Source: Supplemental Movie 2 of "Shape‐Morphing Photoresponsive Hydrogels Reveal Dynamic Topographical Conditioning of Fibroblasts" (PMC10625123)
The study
The authors make a spiropyran-containing pNIPAM hydrogel with a thin SBS elastomer coating. Blue light (455 nm) through a mask is used to make the lit areas shrink, forming grooves or pits; in the dark the surface is left to recover. They test how cells respond to such changes in surface shape.

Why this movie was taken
It follows live normal human dermal fibroblasts on a fibronectin-coated gel given two 5 h rounds of 90 µm wide grooves. In the protocol, cells adhere overnight before the first round, the rounds are separated by overnight recovery, and cells are followed for up to 72 h afterwards. Single panel, greyscale, apparently transmitted light with no fluorescent marker. The printed clock runs from 0 to 4 d 6 h 45 min; scale bar 200 µm. It is not stated where the light rounds fall on this clock, and the grooves are not marked. The dark ring is not identified.

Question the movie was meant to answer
What happens, if anything, to the shape and position of the fibroblasts over this period?

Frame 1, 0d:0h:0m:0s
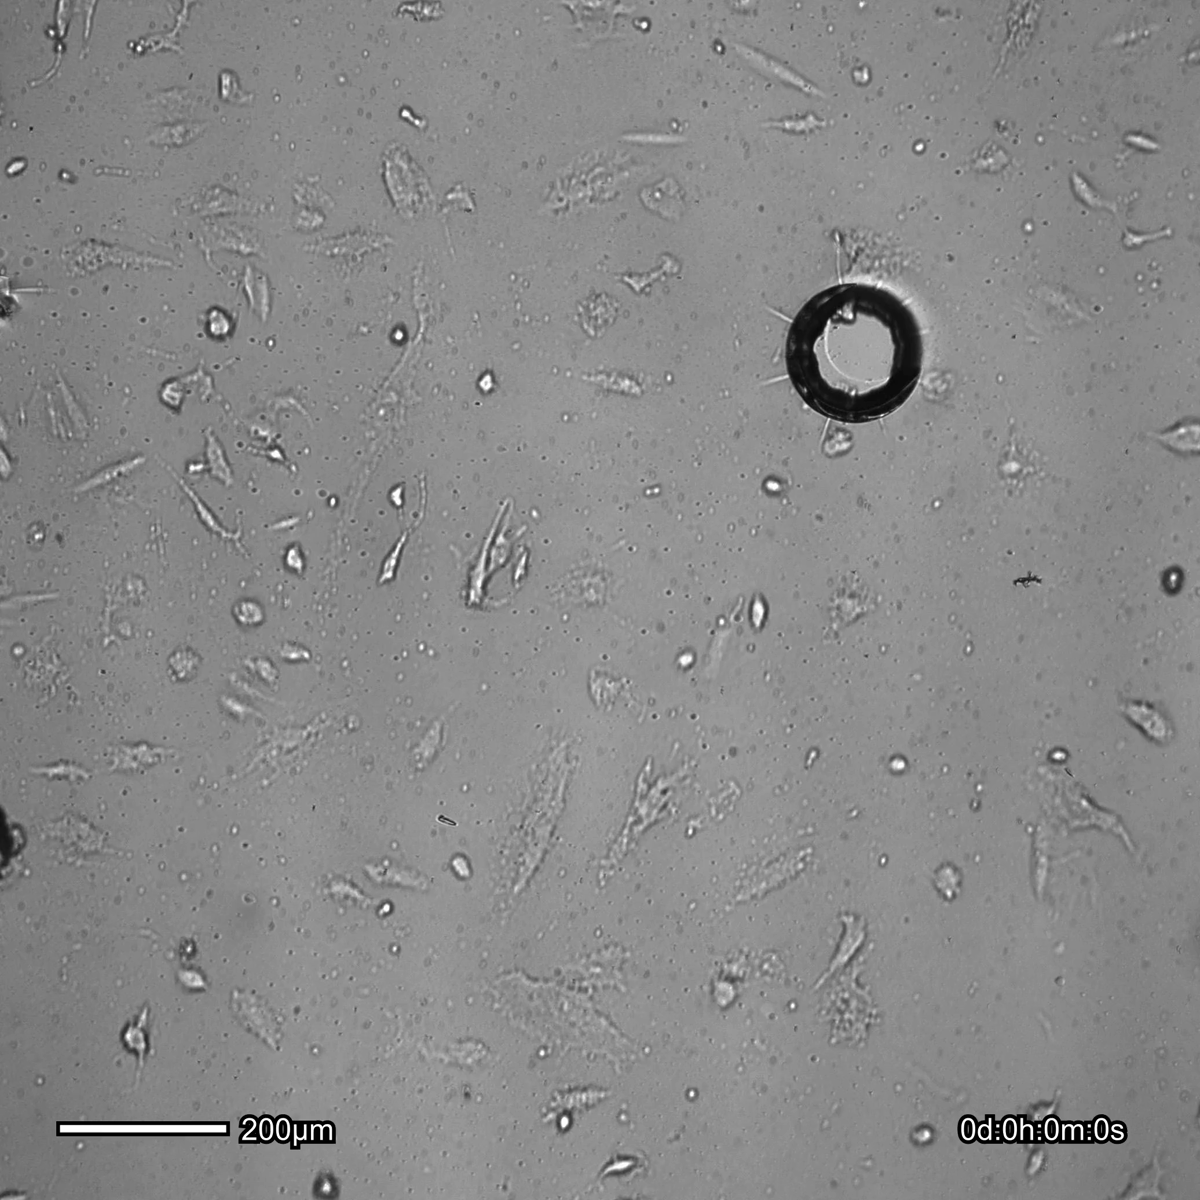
Human dermal fibroblasts are attached to a fibronectin-coated film over a hydrogel that can change its relief beneath them. Fibroblasts typically grip fibronectin through integrins, which link it to contractile actin bundles. Polarised actin growth pushes out a leading edge while myosin pulls in the rear, so a cell's shape shows how it is gripping, pulling and heading. On ridges and grooves in other systems, adhesions and actin bundles often line up with the relief, a response called contact guidance. Grooves 90 µm wide are about as broad as a cell is long, so a cell could sense a wall, an edge or just a gentle slope. The experiment asks whether such relief, made and released twice, changes the fibroblasts' shape or position.

At time zero the population is sparse and mixed: broad, thin, granular cells are well spread, others are slender spindles, and some small bright bodies are rounded, either weakly attached or dying. Long axes point in many directions, with only local similarity among neighbours, so no shared alignment is evident. Most cells have room to move without crowding. The dark ring is probably a trapped bubble or film defect; short lines radiating from it suggest local strain in the coating.

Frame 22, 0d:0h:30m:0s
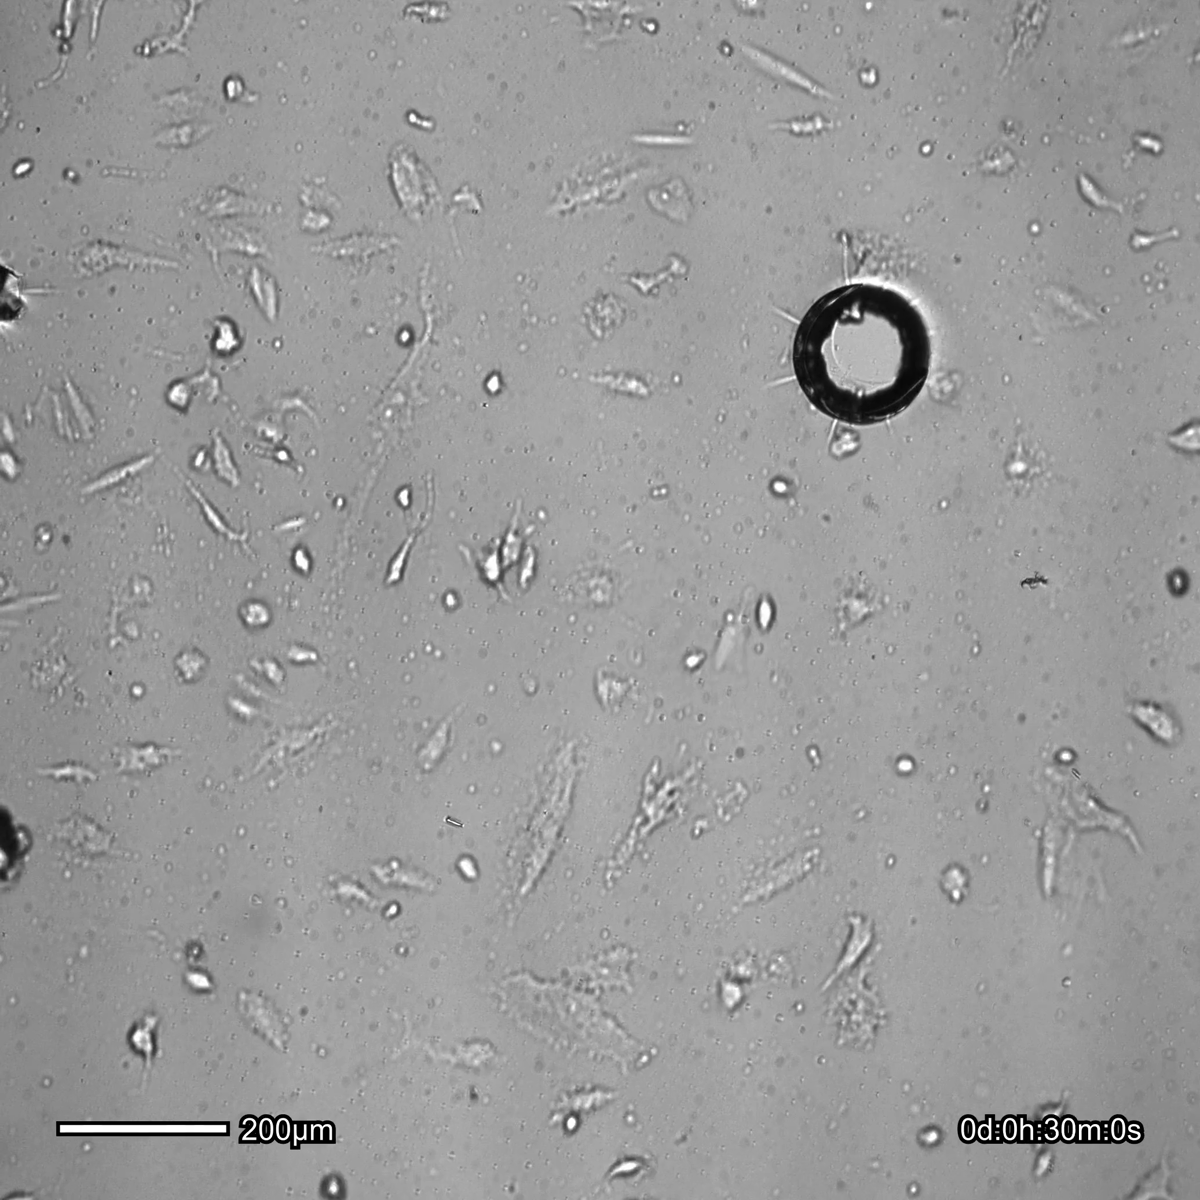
Most fibroblasts hold their shape and place over this half hour, as expected for attached cells that usually crawl only some tens of micrometres per hour. Nearly everything in the field, including the ring, shifts together by a few micrometres, so this is stage or gel drift, not migration.

The exception is a small cluster near the middle. Its longest spindle, about 120 µm at the start, still reaches far at 15 min, but by 30 min it has drawn in to a compact, bright, short-armed body beside its neighbours. Shortening this quick probably means that adhesions at one end let go and myosin pulled the stretched cell body in. Rounding before division or early detachment could begin the same way; whether the cell respreads, divides or lifts off will tell.

Long axes remain mixed, with no parallel bands of cells. A lone contraction points to local cell behaviour rather than a shared response to grooves.

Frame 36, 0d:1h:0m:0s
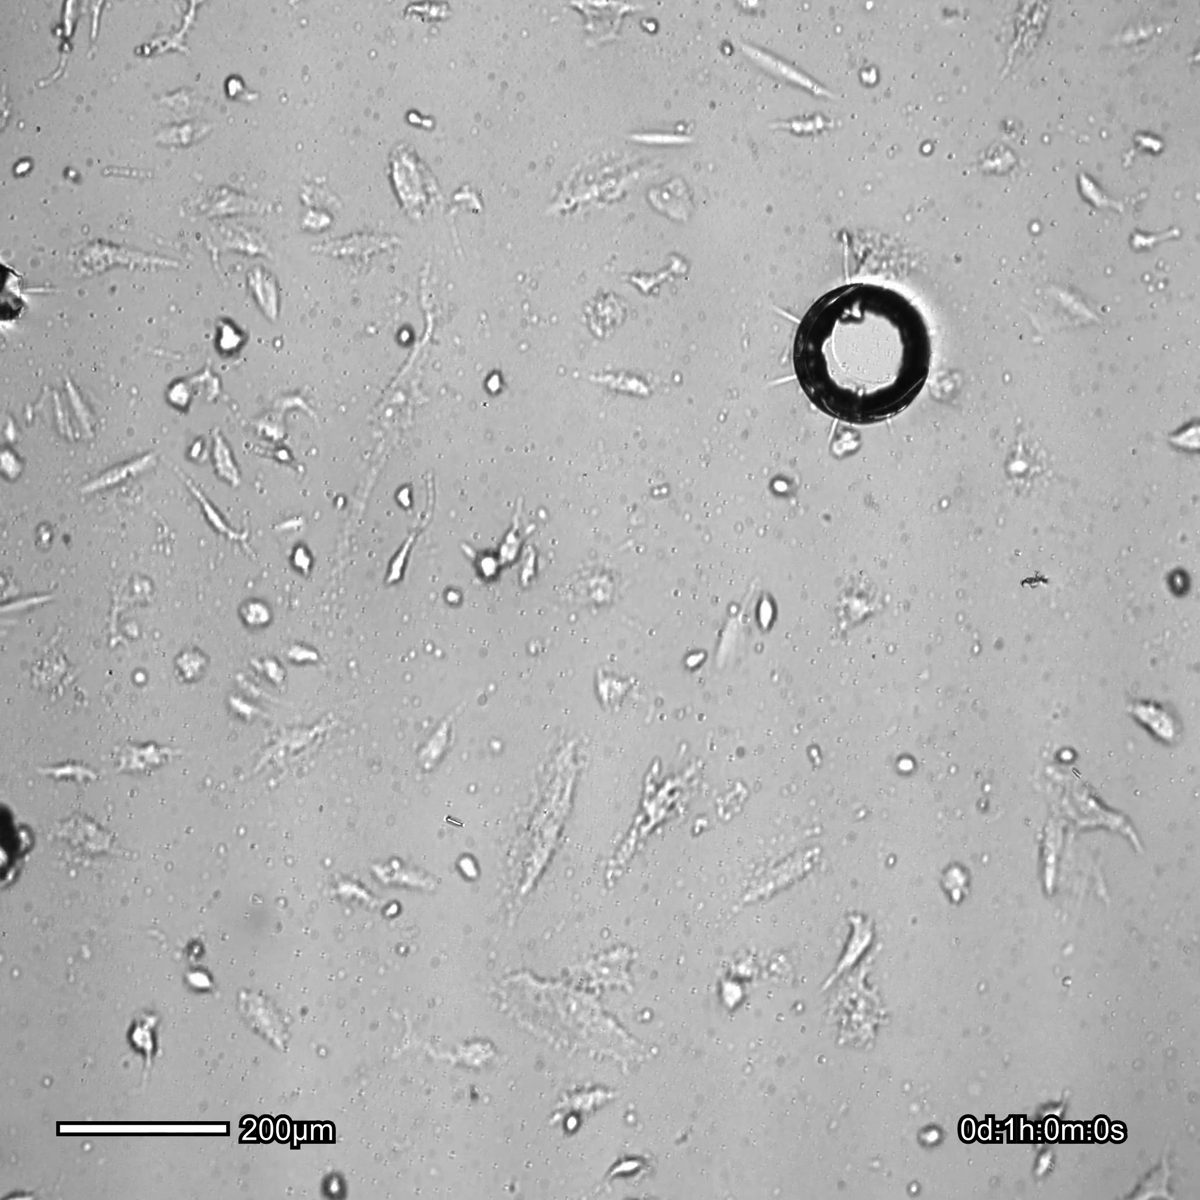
One fibroblast in the central cluster keeps pulling in and rounds up. At 30 min it still had short arms, but by 45 min its body is brighter and more compact, and by 1 h it is a nearly spherical, dark-rimmed body with only thin remnants linking it to the film. It has not respread, which weakens the idea of a simple release of one end. The cell has probably dismantled most of its adhesions while cortical actomyosin tension rounds it, either to enter mitosis or to detach. Division within an hour or two would favour mitosis, while blebbing or floating away would favour loss of grip.

Elsewhere change is small: an already rounded cell toward the upper left alters its outline without spreading, as a weakly held cell might, while spindles and spread cells keep their lengths, places and mixed orientations. There is still no collective response to grooves. The field-wide brightening is an illumination change and does not by itself mark a light round.

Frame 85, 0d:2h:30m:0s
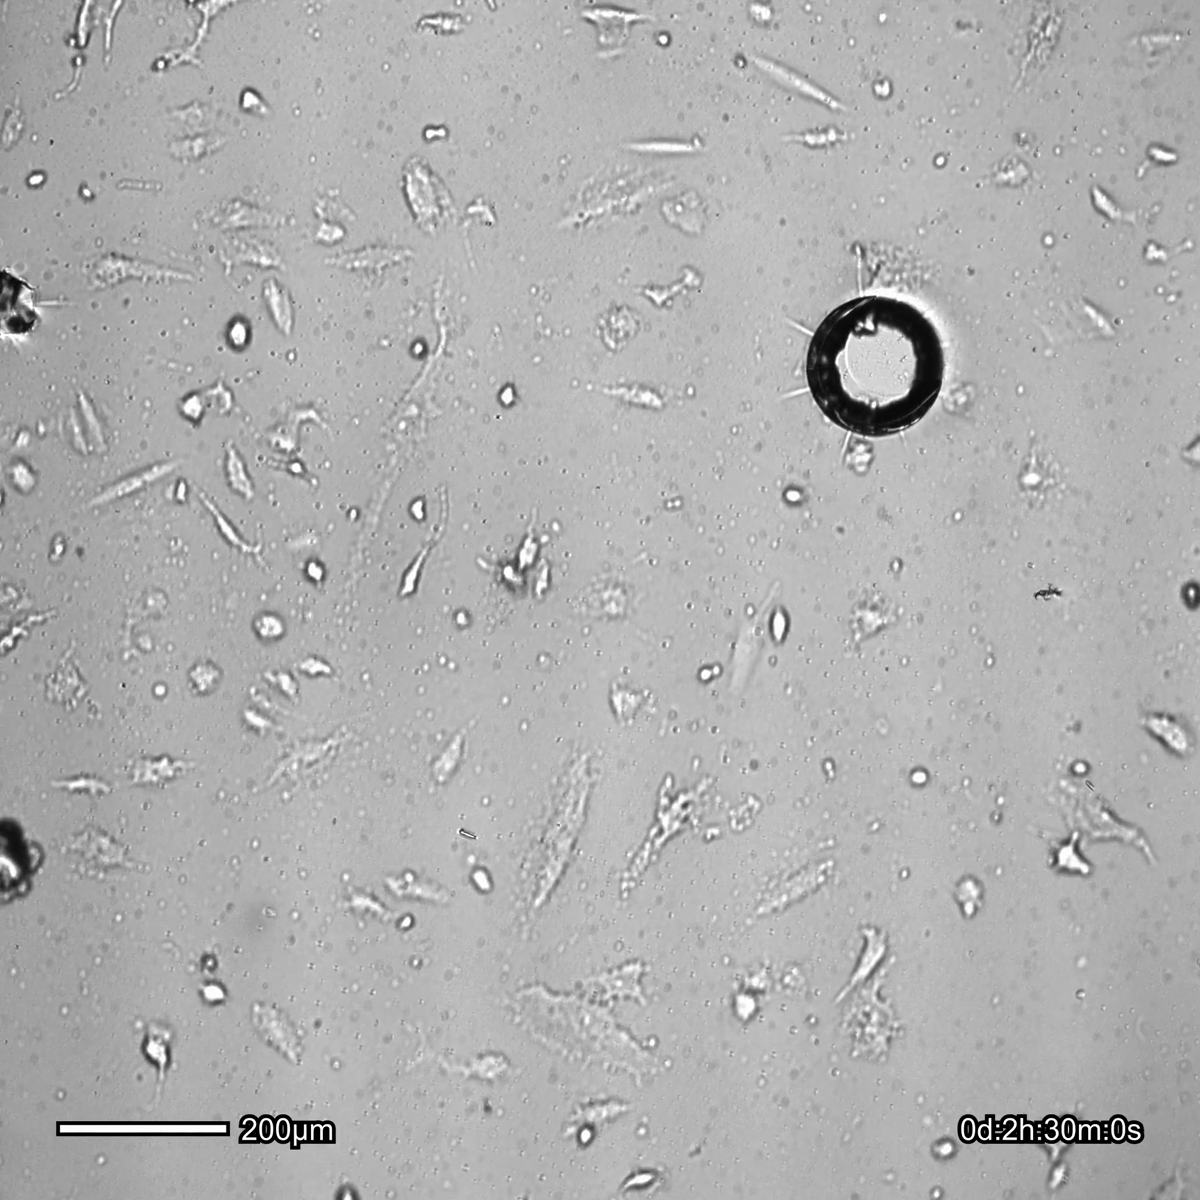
A second fibroblast now pulls in while most of the population keeps its grip. Beside the branched cell toward the lower right, a spindle roughly 100 µm long has broadened by 1 h 45 min and is a compact, bright, angular body about half that length by 2 h 15 min. Myosin is probably drawing in a cell whose end adhesions have weakened. Its corners suggest some anchorage remains, so this is not yet full rounding.

In the central cluster, the sphere has lost its round outline by 1 h 45 min, leaving a smaller, irregular body against its neighbours, and by 2 h 30 min fine granules dot the film where the cell's foot had been. Shrinkage with no clear pair of daughters and no respreading points to a dying cell rather than mitosis, with the granules probably fragments it shed or left behind, though crowding could hide a division. A small bright two-lobed body higher up only turns and rounds; it already had both lobes early on, so this is not a division.

The field's jump of about 20 µm is not migration. Scattered contractions and still-mixed orientations show no coordinated response to grooves.

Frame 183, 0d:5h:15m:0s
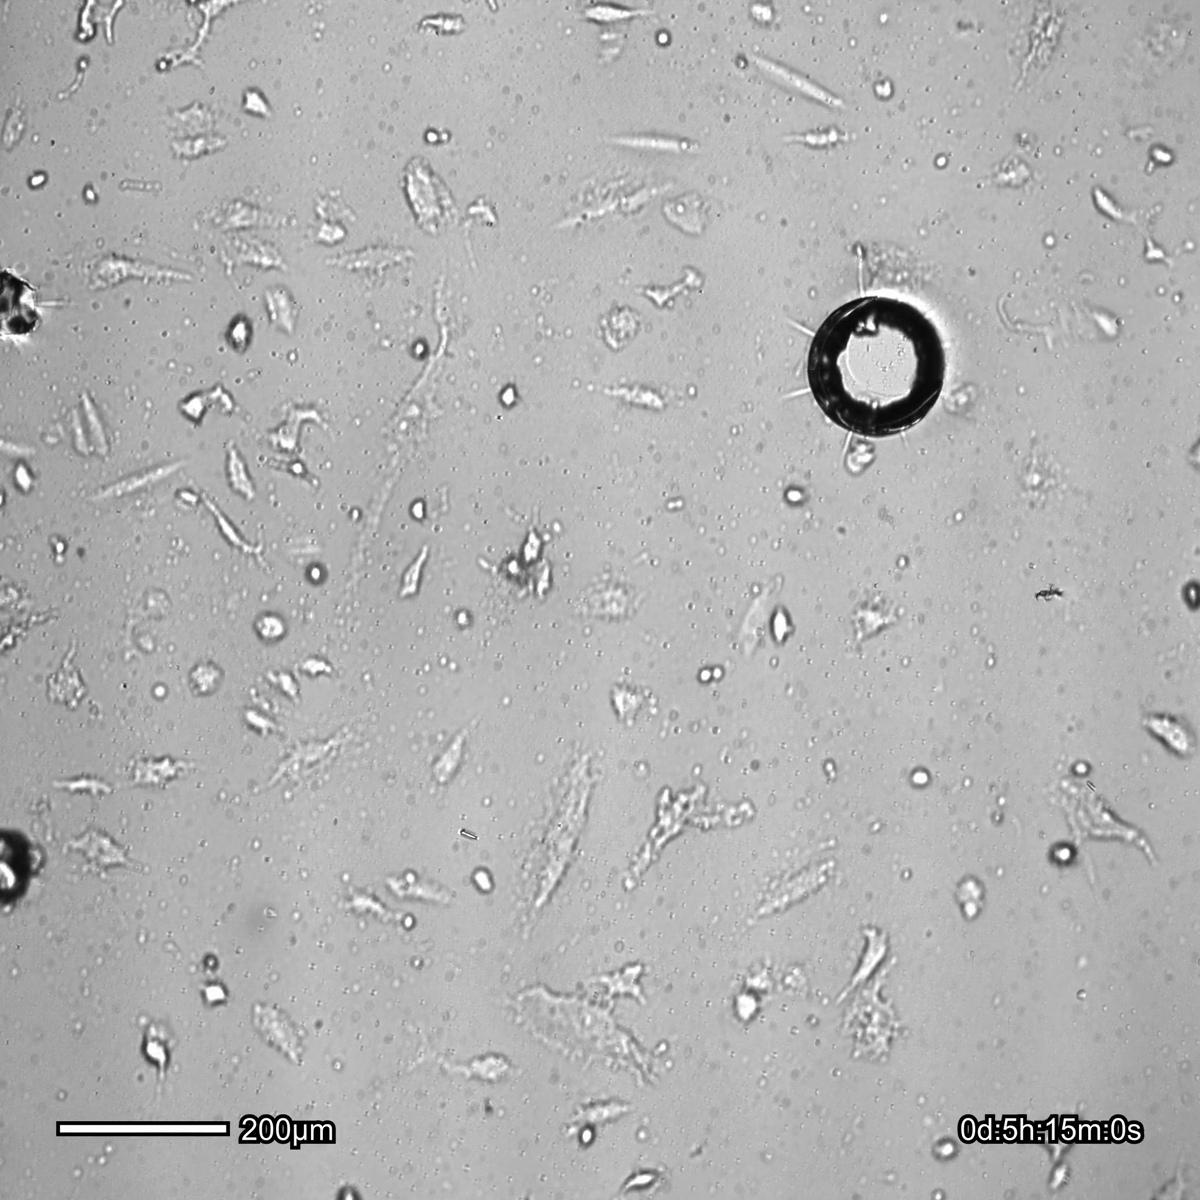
The second contracting fibroblast loses its anchored corners and becomes a dark-rimmed sphere beside the branched cell by 3 h, then stays round to 5 h 15 min. More than two hours without daughters or respreading makes mitosis unlikely; it has probably lost most of its adhesions and may be dying, though its position shows it has not floated away.

Left of the central cluster, a slender fibroblast draws in its long process between about 3 h and 3 h 45 min, while its body barely moves. Weakened tip adhesions pulled in by myosin would explain this, but the body's failure to advance argues against ordinary rear retraction during crawling. Elsewhere, the branched cell left of the rounded one now appears to reach its small granular neighbour through a side arm, probably a new protrusion, so some cells are still extending.

Most fibroblasts keep their place for nearly three hours, slower than the crawling I allowed for earlier. Their mixed orientations still show no coordinated alignment.

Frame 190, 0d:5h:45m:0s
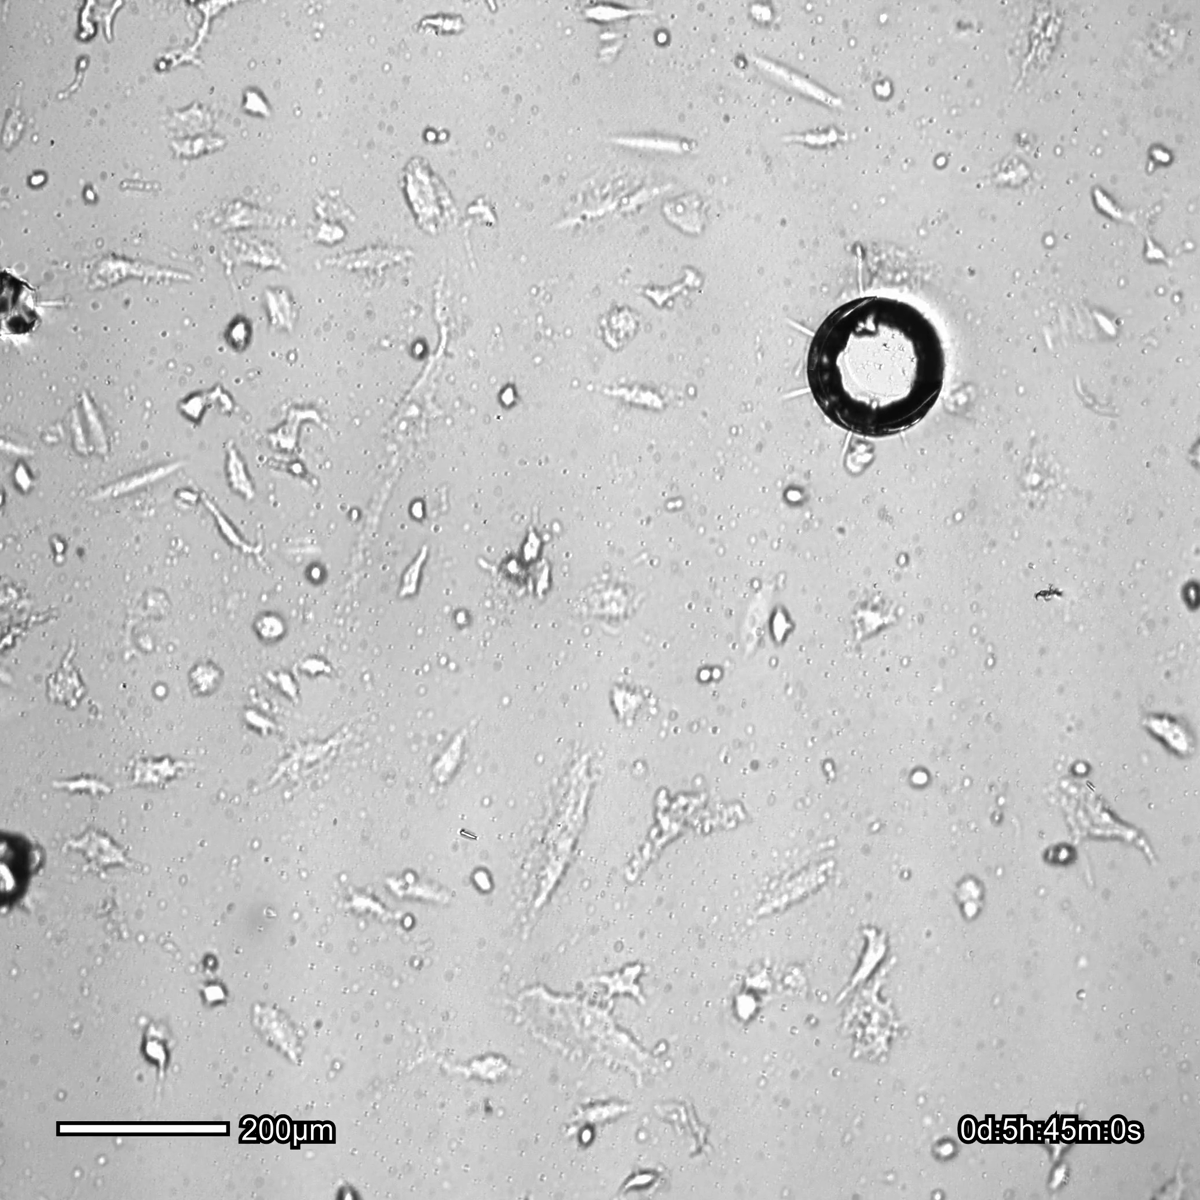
The rounded fibroblast beside the branched cell at the lower right changes shape without dividing. Still a dark-rimmed sphere at 5 h 15 min, it is oval by 5 h 30 min and at 5 h 45 min has a small, dimmer bulge at one side. One unbroken dark rim encloses both parts and no cleavage furrow pinches between them, so a bleb pushed out by cortical pressure, on a cell that is losing its grip or dying, fits better than cytokinesis. More than two hours of rounding is also long for a normal mitosis, although two daughters that respread would still overturn this reading.

The branched cell near the lower centre shortens its side arm by about 10 µm and fills in between its branches, probably local retraction with membrane spreading. Most other cells hold their grip and mixed orientations, so these remain individual changes, with no shared response to grooves. The loose curved strands shifting near the ring and lower edge are probably drifting debris, not crawling cells.

